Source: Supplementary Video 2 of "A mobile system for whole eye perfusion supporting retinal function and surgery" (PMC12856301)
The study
The authors build a mobile cart that pumps an animal's own blood through the ophthalmic artery of a whole eye after its removal, and test it with Yucatan minipig eyes using imaging, electrical recording and surgery.

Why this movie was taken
To examine retinal structure and small vessels at high resolution in a removed right eye (pig 1), perfused at 0.10 mL/min with citrated blood. Imaging was done between 1 and 2 h. This is confocal adaptive optics scanning laser ophthalmoscopy (AOSLO), a single greyscale panel; no fluorescent marker is mentioned for it. The paper says a small retinal vein was imaged, but nothing is labelled in the frames. Saline drops were given to keep the cornea wet and briefly disrupt the image ("blinks"). Frame interval and scale are not given.

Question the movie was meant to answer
What can be seen of the retinal vessel and its contents, and is there any movement within it?

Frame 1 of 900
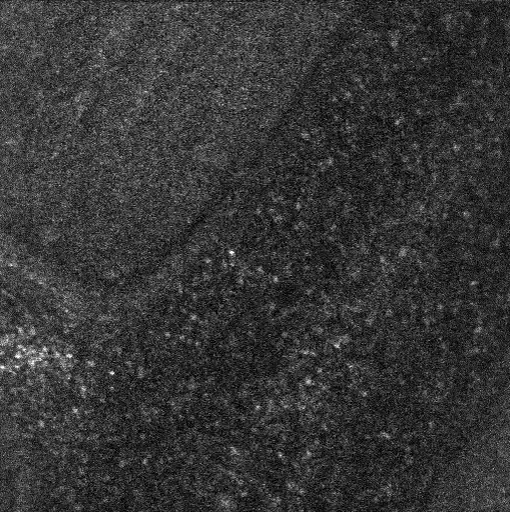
The subject is the inner circulation of a pig retina kept alive outside the body. Blood entering through the ophthalmic artery normally supplies the retinal arterioles, crosses capillaries that serve the inner retina, and drains into venules and veins; the choroid supplies the photoreceptors. Here a pump replaces the heart, and citrate binds calcium to stop clotting. The experiment asks whether this supply reaches a small vein and keeps its blood cells moving, since a vessel can hold blood without carrying flow.

Contrast is unlabelled backscatter from cells, vessel walls and nerve fibres. A narrow dark boundary runs obliquely across the retina, probably a vessel margin. On one side lies a broad, dim band of discrete bright points, with smoother, hazier texture returning beyond its far side. I tentatively take this band as the vein's lumen, with the points as blood cells or small aggregates, but they could instead be reflective retinal cells, such as photoreceptors, making the finely grained side the vessel. A dense cluster of brighter points sits near one end of the band.

A single frame cannot separate flowing from stalled blood. Points that travel along the boundary would support perfusion; a fixed pattern would suggest stasis or tissue.

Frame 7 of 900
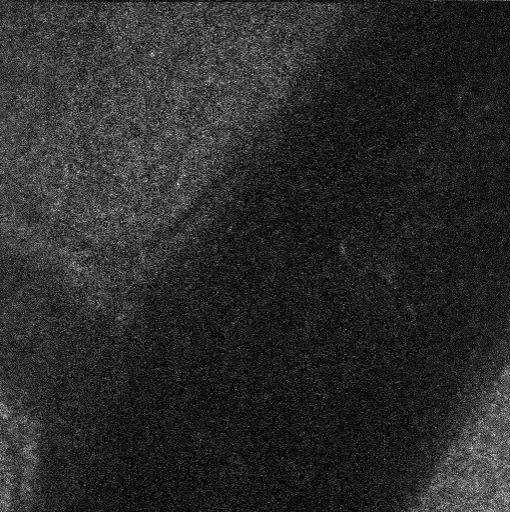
Blood cells are already moving along the vein when the view is lost. Between frames 1 and 3 the bright points in the upper lumen, which is still lit, shift together along the vessel's axis by about 1.5% of the vein's width, while the wall holds its place. A fixed photoreceptor mosaic could not do this, so the points are probably blood cells or small aggregates, carried toward a dark arm on the vein's flank that is probably a tributary.

In frame 3 darkness cuts across both vessel and tissue along the scan direction, as a saline drop on the cornea would. By frame 7 the flanking retina scatters light again, while the lumen between stays dark and has lost its points. At the speed just seen, cells could not have left the whole lumen in four frames, so defocus explains their absence better than washout. The wall also reappears displaced by about 6% of the vein's width, so the drop moved the view. A few faint spots keep their place while the wall jumps, so they are reflections outside the retina rather than stalled cells.

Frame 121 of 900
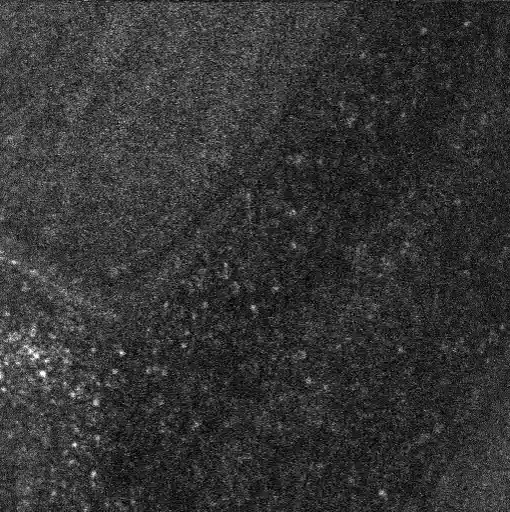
Blood is flowing steadily through the vein and its tributary, and the two streams converge. From one view to the next, bright points in the vein move together along its axis toward the junction, covering about 6% of the vein's width every ten frames. Points in the tributary move toward the same junction at nearly that speed, while the tissue and wall stay still. Vessels that join in the direction of flow drain blood, so this supports a vein with a tributary rather than a branching artery. Jostling or flicker would give no shared direction.

Cells reappear across the lumen by about frames 17 to 26 and sharpen by 45 as the tissue fades relative to them. In that time the blood advances only about a tenth of the vein's width, so focus has returned to cells already present; the vessel has not refilled.

A thin layered wall curves from vein into tributary. The tributary's dense patch and the bright lane along the middle of the vein, strongest around frames 60 to 80, both keep part of their fine pattern while cells cross them. They probably include fixed reflections, perhaps from the vessel's curved wall, rather than being only crowds of cells.

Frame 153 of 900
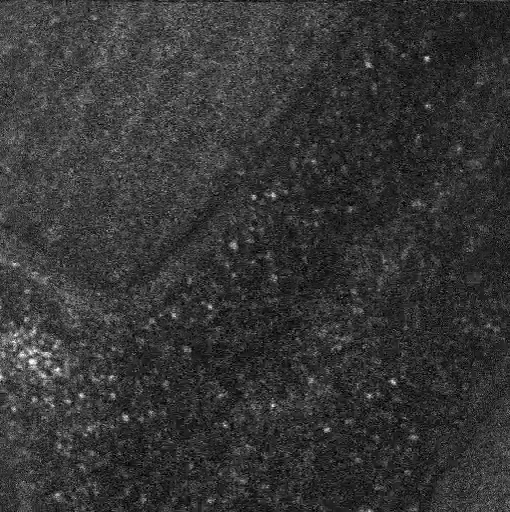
Single cells can now be followed, and they ride the same stream toward the junction. One bright point in the upper lumen moves smoothly along the vein's axis from frame 131 to 143, covering about 8% of the vein's width. Most of the other points shift with it, though many soon dim or leave focus. A bright spot on the tributary wall stays fixed to the junction corner, so eye drift does not explain the motion.

Speed differs across the vessel. A cell just below the wall's corner, where the two streams meet, creeps from frame 137 to 147 at only about a third of the mid-vein speed before dimming. Slow flow is expected beside a wall and at the apex of a confluence, so this cell need not be adhering to the wall; it could be a leukocyte, a red cell or a small aggregate.

The tributary's dense patch stays in place while cells pass through it, and neither vessel changes calibre.

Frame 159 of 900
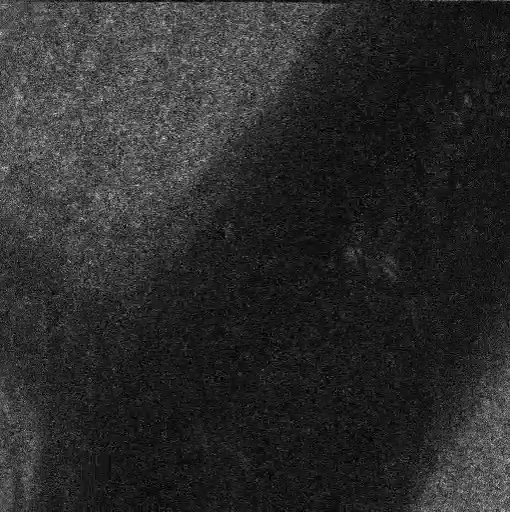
The vein probably still holds its blood. What changed is that the eye's optics were interrupted again, most likely by another saline drop, so this interval says little about flow. The whole retina goes nearly dark by frame 155, the vein's outline returns by 156, and the flanking tissue scatters strongly by 159 while both lumens stay dark and almost empty of points. The same sequence followed the first dimming, after which the cells came back, so a second emptying of the vessel is unlikely. Defocus would blur small cells away, and the blood column may also shade the tissue behind it.

Tissue now brightens on both sides of the vein and along the tributary's far side, which strengthens the reading of a confluence. The vein's two margins shift slightly the same way, suggesting displacement of the view rather than dilation. A few faint patches within the vein hold their place from 155 to 159, so they are probably reflections rather than stalled cells. The cells tentatively followed earlier are lost here.

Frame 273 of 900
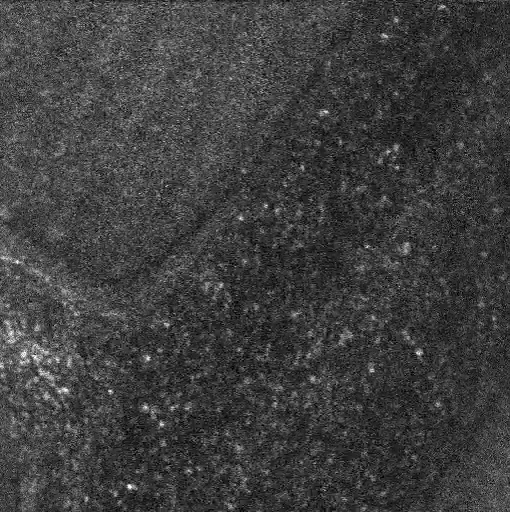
Blood is still flowing through both branches after the interruption, at the same speed and in the same direction as before it. From about frame 178 the points in the vein again move together toward the junction, about 6% of the vein's width every ten frames, and those in the tributary converge on the same place. Several cells can be followed for more than 20 frames, for example from 191 to 215 and from 203 to 225. Focus has therefore returned to moving blood; the vessel did not empty and refill.

The wall is a good control. Bright spots on the tributary wall persist throughout and drift slowly with the junction corner as the displaced view settles back. They belong to the wall, perhaps as mural cells or simple reflections.

The lengthwise lane returns along the middle of the vein, strongest around frame 219. Its fine pattern repeats that seen before the interruption and stays fixed to the retina while cells pass, so it is not a stream of cells. A reflection from the curved vessel wall is the likeliest source. Neither calibre changes.

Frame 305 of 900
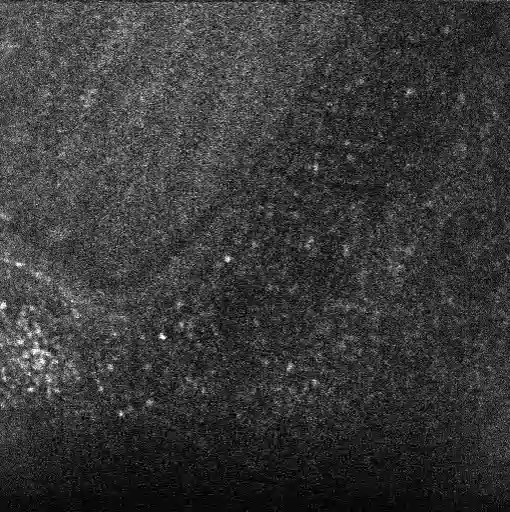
Blood keeps flowing toward the junction in both branches until the light fails. Points in the vein move together at the same speed as before, right up to frame 305, and the tributary's cells join them from the side, while the layered wall and its junction corner hold their place.

Cells linger where the tributary opens into the vein because the streams are slow there. Just below the junction corner they move at about 40% of the mid-vein speed. Two slow points noticed near the tributary mouth from frame 284 to 294 suit this zone and need not be adhering. Along the vein's near wall the cells move at roughly half the central speed, as expected of laminar flow.

The tributary's dense patch keeps much of the same fine pattern beside the same stretch of wall while cells cross it without slowing, so it is neither a clot nor a crowd held in place.

By frame 305 darkness crosses tissue and both lumens alike, so it marks another optical interruption, probably a saline drop, not a loss of blood.

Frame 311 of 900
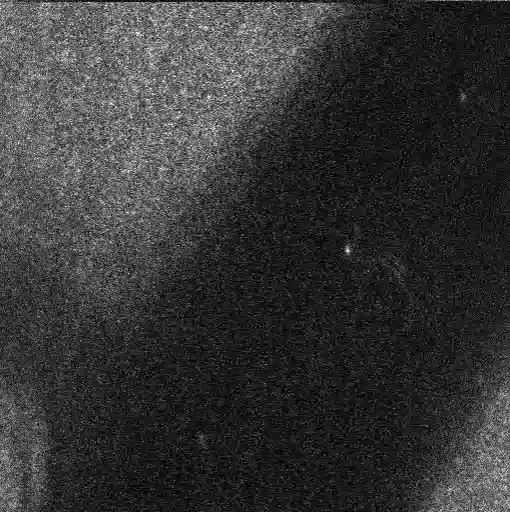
The vein and tributary probably still hold their blood, and their dark shapes now support this. After the whole retina goes nearly black at frame 307, probably from a saline drop, tissue brightens on both sides of the vein and beyond the tributary by 311, while both lumens stay dark. If focus has slipped to deeper retina, a blood-filled vessel would shade the tissue beneath it, because red cells absorb and scatter light; a vessel washed clear should shade it much less. At 308 the vein still shows faint grain, which fades by 311 as the tissue brightens, as a focus shift away from the cells would do.

Three faint spots over the vein hold their place from 307 to 311, and two coincide with points seen at 305. They are probably reflections in the optical path, so they should not be counted as slow or stalled cells. Flow cannot be judged here, and the vein's margins give no clear sign of dilation or collapse.

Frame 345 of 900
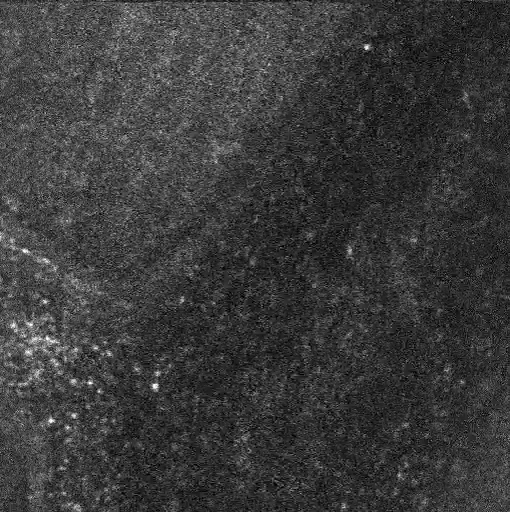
Blood is flowing toward the junction again as soon as its cells come back into focus. Tissue sharpens first, by frames 317 to 322, then the layered wall. Cells appear first in the tributary, around 323 to 329, and then up the vein, where they move together along the axis. In this time the blood could advance only about a tenth of the vein's width, so focus has returned to a vessel that stayed full.

A bright point near the vein's far wall takes small steps in the same direction from frame 329 to 333, more slowly than cells in mid-vein. Flow is expected to be slower beside a wall. Spots on the tributary wall stay fixed to the junction corner meanwhile.

The flanking tissue shows faint parallel streaks, probably bundles of ganglion-cell axons. Because these lie in the inner retina, I should soften my earlier claim that focus had slipped deeper: the dark lumens are weaker evidence of shading by blood than I suggested.

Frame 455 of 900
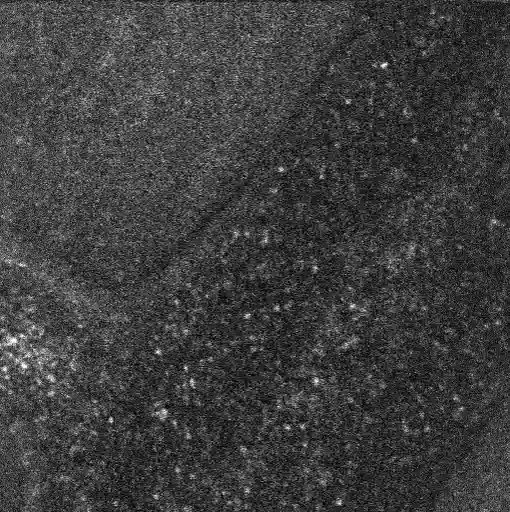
Blood flows steadily through both branches throughout this long uninterrupted stretch. Cells in the vein move together toward the junction at about 6% of the vein's width every ten frames, the same as earlier. One is followed for 36 frames, from 403 to 439, over about a quarter of the vein's width. The vein holds its calibre to within about 1%, and a narrow dark strip lines its margin by the tissue, either wall or a cell-poor plasma layer.

The lane along the middle of the vein builds from frame 363, is strongest around 380 to 420, and fades by 455. Its fine pattern is the same as in earlier stretches and stays fixed to the retina while cells pass across it. As it strengthens, the tributary's dense patch dims and the bright wall spots fade; all reverse as it weakens. A slow focus shift explains these opposite changes, with the lane and patch probably reflecting at different depths. The lane reappeared after each earlier interruption, so drops probably reset the focus and it then drifts back. It should not be read as a cell-rich stream.

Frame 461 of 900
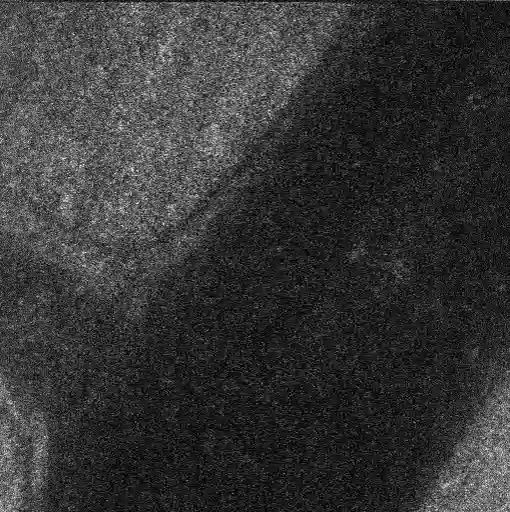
The vein and tributary probably still hold blood, and this fourth optical interruption, most likely another saline drop, says nothing reliable about flow. Darkness cuts across tissue and vessel alike in frame 456. The retina is still dim at 459, then tissue on both sides of the vein scatters strongly by 460 and 461 while both lumens lose their cell points, as in the earlier interruptions. Two faint patches over the vein hold their place from 456 to 461, so they are probably reflections rather than stalled cells.

The wall is more informative here. The narrow dark strip along the vein now has a brighter band between it and the lumen, and the tributary's far margin shows a similar layering. This corrects my suggestion of a cell-poor plasma layer, which should directly border the blood column: the strip is more likely part of the wall or its boundary with surrounding tissue, though edge optics could contribute. Neither vessel shows clear dilation or collapse.

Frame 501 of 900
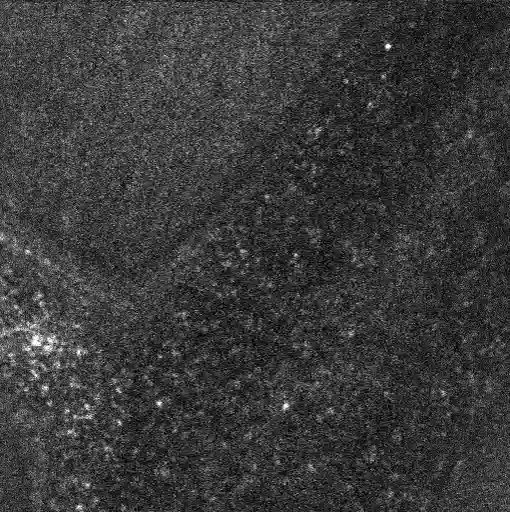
Blood is still flowing toward the junction after the fourth interruption. Most lumen points that can be matched between neighbouring views shift along the vein's axis, whereas a small group of bright points in the flanking tissue keeps its arrangement from frame 468 to 474, so unstable optics do not explain the motion. The tissue points could be glial or immune cells, or reflective structures among the axon bundles.

The speed depends on where a cell lies. A bright cell close to the vein's wall moves from frame 487 to 493 at about half the central speed, while one farther into the lumen moves from 489 to 499 at the full central speed. Both travel toward the junction, well beyond the slow drift of the wall. This is the profile expected of laminar flow, and slow cells beside the wall need not be adhering.

Cells reappear throughout the lumen as the tissue fades, far sooner than the flow could carry them there, so focus has returned to blood already present. The tributary's dense patch reforms with its earlier pattern beside the same wall. The faint patches over mid-vein stay fixed through 494, consistent with reflections.

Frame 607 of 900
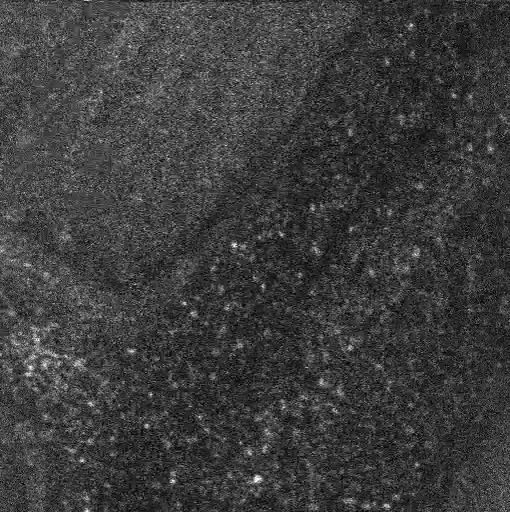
Blood flows toward the junction in both branches throughout this long stretch, without slowing. Cells in the vein still cover about 6% of the vein's width every ten frames, and those in the tributary nearly as much. About a quarter of the vein's bright points reappear just downstream in the next view sampled, and almost none appear upstream. The two bright spots on the tributary wall stay fixed to the junction corner and drift only with it. Neither vessel changes calibre.

The tributary's dense patch dims from about frame 531 to 572 and is partly restored by 589, but it keeps its fine pattern, so these are changes in focus or reflection rather than a clot breaking up and reforming. The lane along the middle of the vein is strongest around 525 to 540 and then weakens. It opposes the patch only loosely here, so a single focus shift may not explain everything.

The interruptions so far are about 150 frames apart, which suits drops falling steadily from a reservoir better than a vascular rhythm.

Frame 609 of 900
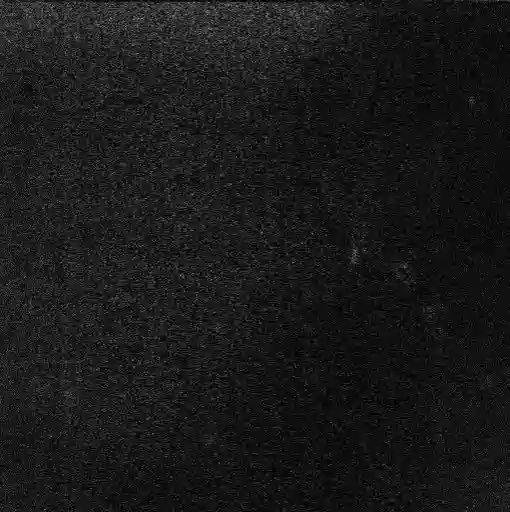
The vein and tributary probably still hold their blood, because this fifth interruption removes the view of the whole retina rather than of the blood alone. Between frames 607 and 608 the tributary's dense patch, its wall spots and the neighbouring tissue all vanish together. Washout or a sudden stop in flow would leave the wall and tissue visible, so an optical cause, most likely another saline drop, fits better. The cells were still moving toward the junction between 605 and 607, far too slowly to leave the lumen in one or two frames. By 609 only the tissue beside the upper vein scatters faintly; the vessel margins are too dim to judge calibre.

Three faint, smeared patches remain over the vein. They resemble those seen in earlier interruptions and are probably reflections, not stalled cells.

The spacing is again about 150 frames. In earlier interruptions, at frames 3, 305 and 457, darkness arrived partway through a scan, so the drops fell during recording and the interruptions are not simple joins between clips. Individual cells still cannot be matched across the gap.

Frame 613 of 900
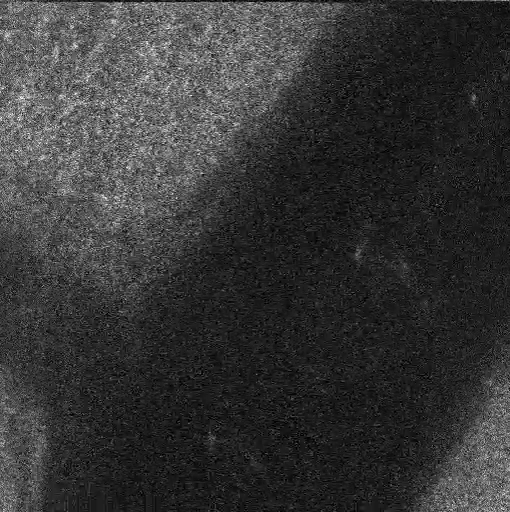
The vein and tributary probably still hold their blood, as the retina around them comes back into view after the fifth interruption. Tissue across the vein scatters first, at frame 611, then the wedge between the two vessels brightens sharply by 612 and changes little by 613. Such an uneven, abrupt return suits saline clearing from the cornea or focus jumping better than any change in blood supply.

Both lumens stay dark. Faint grain in the lower vein at 611 is mostly gone by 612 as the tissue brightens, repeating the loss seen within a few frames of 308 and again suggesting focus leaving the blood cells rather than washout, which would be far slower at the speed the cells were moving. The patches over mid-vein and one spot lower down barely move although the vessel wall has jumped by about 6% of the vein's width, so they are probably reflections.

The wedge's tissue carries short oblique streaks, consistent with axon bundles, and darkens gradually toward the junction. The vessels' outlines match the earlier confluence, with no clear dilation or collapse. Flow cannot be judged here.

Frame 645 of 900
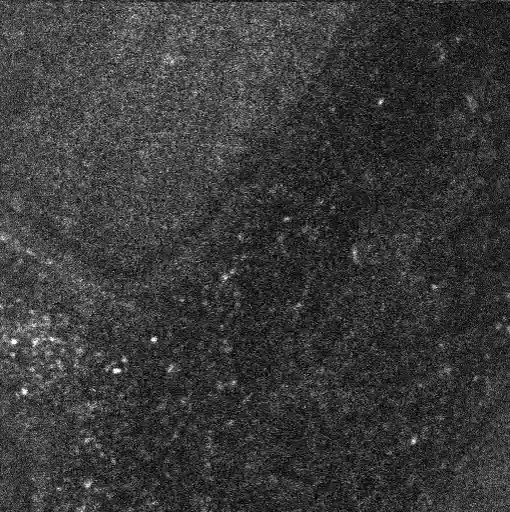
Blood is again seen flowing toward the junction as focus returns to its cells. Near the wall of the upper vein a bright cell moves along the axis from frame 625 to 629, and others in the lumen move the same way. Two faint patches over the vein, already present when the lumens were dark, keep their place while the wall drifts, so they are reflections rather than stalled cells.

Two bright points at the tributary mouth are not stationary. From 639 to 647 both advance steadily downstream at about half the central speed of the vein. They lie below the junction corner, where the two streams meet and flow is slow, so they could be leukocytes, red cells or small aggregates carried by the stream; nothing shows that they adhere.

Tissue sharpens first, the layered wall emerges by 618 to 624, and cells follow from about 621, appearing in the tributary and lower vein before the upper vein. Blood could advance only a small fraction of the vein's width in that time, so this is refocusing rather than refilling. The tributary's dense patch returns at the same place, and the vein's calibre shows no clear change.

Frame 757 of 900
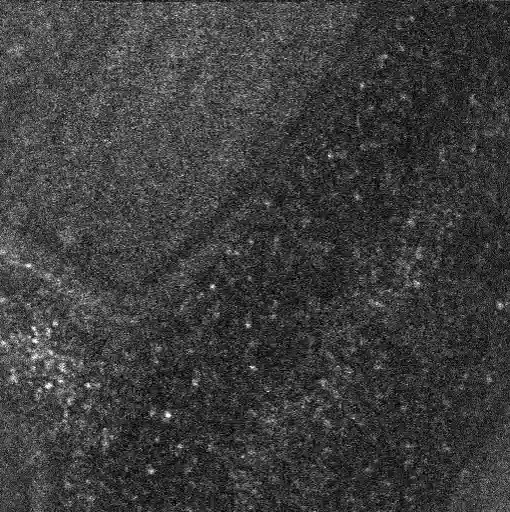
Blood flows steadily toward the junction through both branches, with no interruption in this stretch. The vein's cells keep the same direction and the same speed, about 6% of the vein's width every ten frames, and the tributary's stream joins from the side. The junction corner and layered wall move only slightly together.

Visible cells multiply across both lumens by about frame 682, then thin out after 710 as the wall sharpens. The speed does not change meanwhile, so a slow focus shift from blood toward wall explains this exchange better than changing cell numbers. The lane along the middle of the vein peaks around 677 to 682, as the tributary's patch and wall spots dim, and they recover as it weakens. Lane and patch each keep their fine pattern, so both probably come from fixed reflectors at different depths, with cells passing across them.

By 720 the dark strip and its brighter inner layer continue around the corner into the tributary, supporting a shared wall structure rather than plasma. Neither vessel dilates or narrows.

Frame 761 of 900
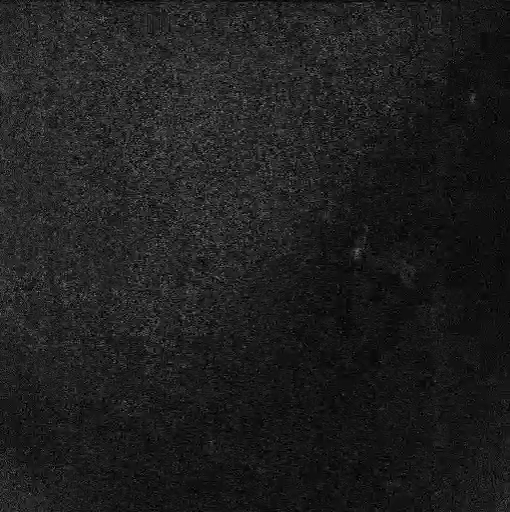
Blood is still flowing when this sixth interruption, most likely another saline drop, hides lumen, wall and tissue alike. In frame 759 the upper vein is still visible while the tributary's dense patch and lower vein vanish, because the scan was partway through the retina when the light was lost.

That surviving part offers a rare short comparison. From 757 to 759 the points of the upper vein shift together along its axis toward the junction, by a little over 1% of the vein's width, which is the step expected from the speed seen earlier. The wall does not share this shift. Some points change or appear, including a bright one in the upper vein, as cells enter or leave focus. The flow therefore continued into the interruption, and cells moving this slowly could not have emptied the lumen in the next frames.

By 760 to 761, tissue between the vessels scatters faintly while the vein stays darker. Patches fixed over it are probably reflections. Calibre cannot be judged.

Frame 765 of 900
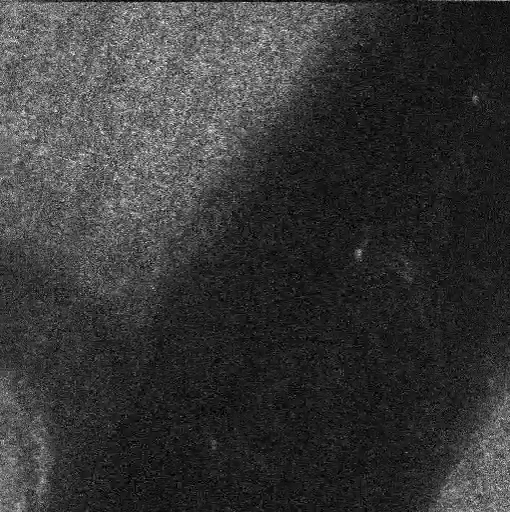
The vein and tributary probably still hold their blood as the retina returns to view after the sixth interruption. By frame 763 tissue across the vein and beyond the tributary already scatters strongly, while the wedge between the vessels catches up only at 764 and barely changes by 765. The scan seems to reach the wedge first, so light probably recovered partway through that pass. This gives a simpler reading of the same order at 611 to 612, which I had put down to uneven clearing or a focus jump.

Both lumens stay dark, and the faint grain in the vein at 763 weakens as tissue brightens, as before. Three spots over the vein hold their place from 761 to 765, so they are probably reflections, not stalled cells. The tributary's far margin keeps its layered look, which suits a wall. The confluence keeps its outline without clear dilation or collapse, but flow cannot be judged.

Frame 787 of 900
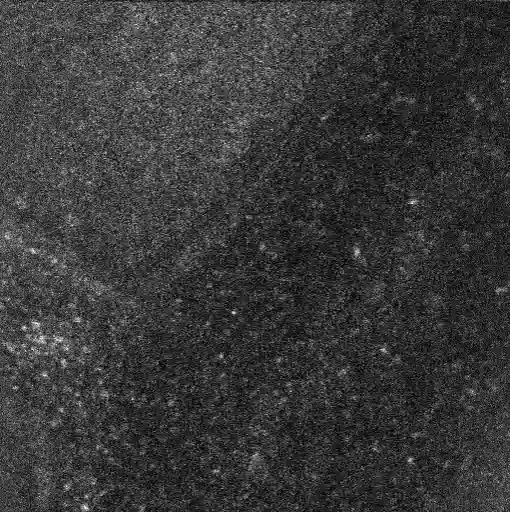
Blood is again flowing down the vein as its cells return to focus. A bright cell in mid-lumen, beside the junction, can be followed from frame 779 to 787 along the vein's axis, covering about 5% of the vein's width. This is the full speed measured before the interruption, so it is carried by the main stream rather than creeping. Other cells shift the same way while the spots on the tributary wall stay fixed to the junction corner. Another bright point near the far wall shifts slightly downstream from 776 to 783 while dimming, a weaker case. Many points cannot be followed for long because they fade or leave focus.

The tissue's axon-like streaks and layered wall sharpen by 769 to 772, before lumen points and the tributary patch return from 776. The flow could refill only a small part of the lumen in that time, so this is refocusing of a vessel that stayed full. The patch returns at the same place.

A spot over mid-vein stays fixed while the wall drifts, as a reflection outside the retina would.

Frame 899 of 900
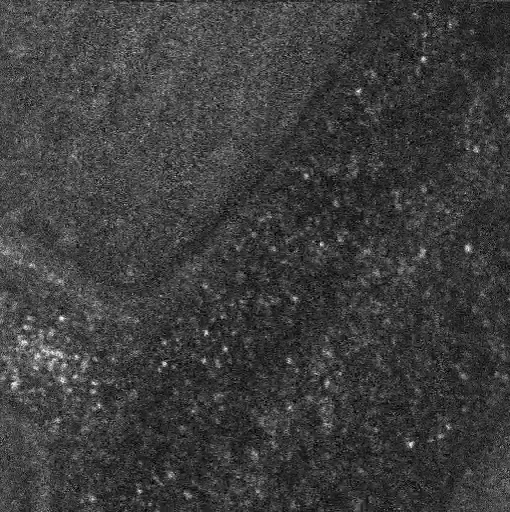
Blood is still flowing toward the junction as the movie ends, with no sign of stalling. The vein's cells move at the same speed as at the start, to within a few percent, and the tributary still delivers its stream to the same place, while the junction corner and layered wall hold still.

A short file of three bright points in the lower tributary, near where it enters the vein, at about frame 861 is carried downstream. It breaks up within a few frames while its brightest member moves on toward the vein through 873. This suits separate cells travelling in line better than a firm aggregate.

Around 824 to 829 the lane along the middle of the vein peaks as the tributary's patch and wall spots fade, and by 843 these are recovering. Both lane and patch keep the pattern seen in earlier stretches, so neither is a stream or a clot. The lane has strengthened roughly 60 to 110 frames after each interruption, which suits focus drifting back after each drop between reflectors at different depths.

The wall's dark strip sharpens by 862, and neither vessel changes calibre.

